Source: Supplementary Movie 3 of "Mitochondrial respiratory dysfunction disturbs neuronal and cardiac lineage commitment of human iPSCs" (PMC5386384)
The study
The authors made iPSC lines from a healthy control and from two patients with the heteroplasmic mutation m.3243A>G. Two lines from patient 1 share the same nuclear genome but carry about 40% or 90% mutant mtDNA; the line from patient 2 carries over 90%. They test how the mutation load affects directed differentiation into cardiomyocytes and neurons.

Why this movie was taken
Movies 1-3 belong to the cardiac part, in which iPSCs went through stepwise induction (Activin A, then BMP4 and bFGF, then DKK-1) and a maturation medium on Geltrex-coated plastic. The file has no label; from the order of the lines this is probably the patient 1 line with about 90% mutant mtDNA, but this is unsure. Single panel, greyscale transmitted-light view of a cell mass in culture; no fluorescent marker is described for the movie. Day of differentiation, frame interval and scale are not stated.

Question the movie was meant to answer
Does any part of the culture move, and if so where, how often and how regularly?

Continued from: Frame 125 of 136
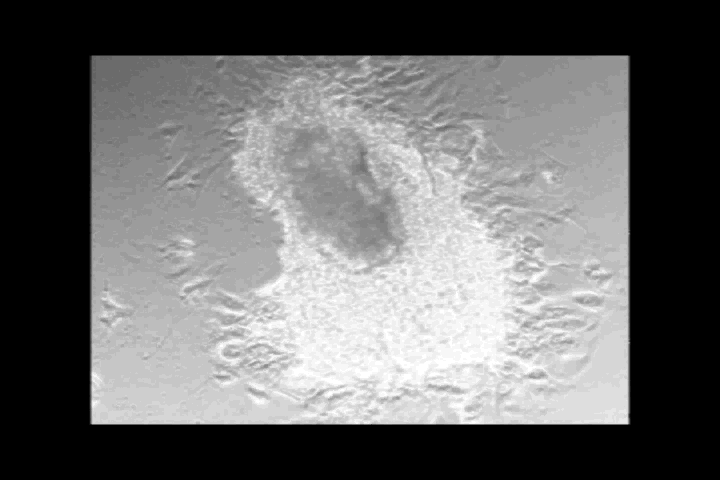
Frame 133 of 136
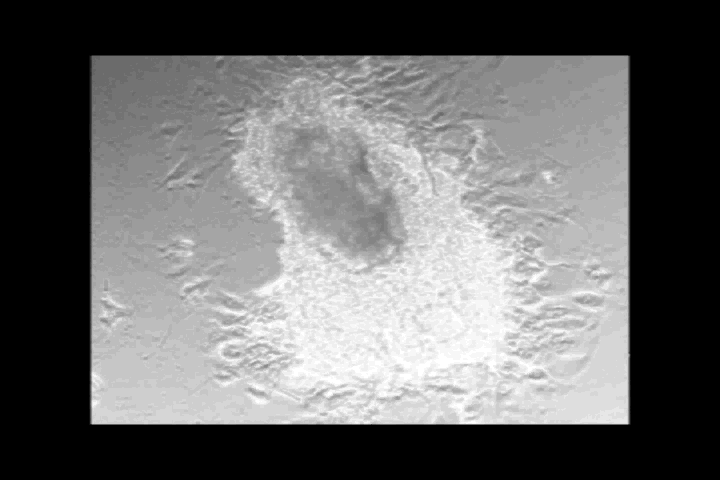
The colony ends the movie at rest again. The mound, the cleft, the rim and the sheet creep through the last few percent of recoil and hold, and nothing pulls on the margin cells.

The tissue has now beaten twice in the same way: the sheet below the mound shortened, drew the mound and the nearby margin toward it, and let them go in the same order, starting beside the mound and ending at the lowest strip. The strokes were equal in size and about 90 frames apart, with full rest between them. Coupled cardiomyocytes driven by a slow spontaneous pacemaker are the most likely cause, although only markers such as troponin T would prove identity.

These cells can therefore excite, shorten, relax and recover, so enough ATP is made by some route. If the line does carry about 90% mutant mtDNA, that load did not abolish beating in this colony. Two beats give a single interval, so regularity, differentiation efficiency and any partial energy deficit remain unmeasured.

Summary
The differentiating iPSCs form a thick mound attached to a compact sheet, with spindle-shaped cells at the margin. The colony beats twice. In each beat the sheet below the mound shortens, losing about 6% of its visible area, and pulls the mound toward it by about 3% of the mound's length. The concave colony edge beside the bare substrate moves farthest, and margin cells near the sheet are tugged by about a fifth as much as the mound. The mound itself does not shrink; its upper edge is stretched by 4-5%, so it behaves mainly as a load. Relaxation starts in the sheet next to the mound and ends in the lowest strip, which is still compressed when the mound is nearly back.

The most likely cause is coupled cardiomyocytes: calcium rises, sarcomeres shorten, calcium is cleared, and the stretched tissue recoils. Both beats return completely and are equal in size, so the cells recover calcium stores and have enough ATP for this work. Cell identity, calcium, ATP and mutation load are not reported by the movie.

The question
Yes, part of the culture moves: the mound, the compact sheet and the adjoining colony edge, with weak tugging of nearby margin cells. Isolated cells on the substrate stay fixed, which rules out drift. The first beat starts near frame 5, peaks near 17 and is about nine tenths relaxed by 33. The second is under way at 97, peaks near 109 and has relaxed as far by about 123. Between them, from about frame 45 to 93, every picture is at rest, so no comparable beat was missed.

The beats are about 90 frames apart. The second falls between the picture times of the first, so it is not a looped copy. Each recorded picture is held for four frames, so a beat covers only about seven pictures. One interval cannot establish regularity. If the file plays in real time at a usual 25-30 frames per second, which is a guess, the rate would be roughly 17-20 beats per minute.

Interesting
1. The sheet shortens while the mound is stretched. The shortening cells are probably mostly in the sheet, although a thick mound that contracts weakly or bulges out of the image plane could hide some of its own shortening. I am fairly sure of the strain pattern and less sure of its cause. Troponin T staining after filming and calcium imaging of both zones would test this.

2. Relaxation is ordered, from beside the mound to the lowest strip, in both beats. Late activation, slower calcium removal or a different load at the far end could all delay it. In another human iPSC-cardiomyocyte sheet, relaxation began at the geometric centre (PMC7511828). I am confident of the order and not of the mechanism. Faster filming with calcium or voltage mapping, and pacing from different sites, would separate these.

3. A high mutation load, if this line carries it, did not prevent beating here. That agrees with other m.3243A>G cardiomyocytes with loads up to 85%, which contracted although respiration was impaired, and in which ATP fell in only one of two patients (PMC9406376). Movies 1 and 2 of the same study also show two beats each, about 66 and 58 frames apart, so this colony has the longest interval. The lines are unlabelled, the frame rates may differ and each movie shows one colony, so I would not yet tie the slower beat to the mutation. Many colonies per line with known timing, plus ATP reporters in the isogenic 40% and 90% lines, would test it.

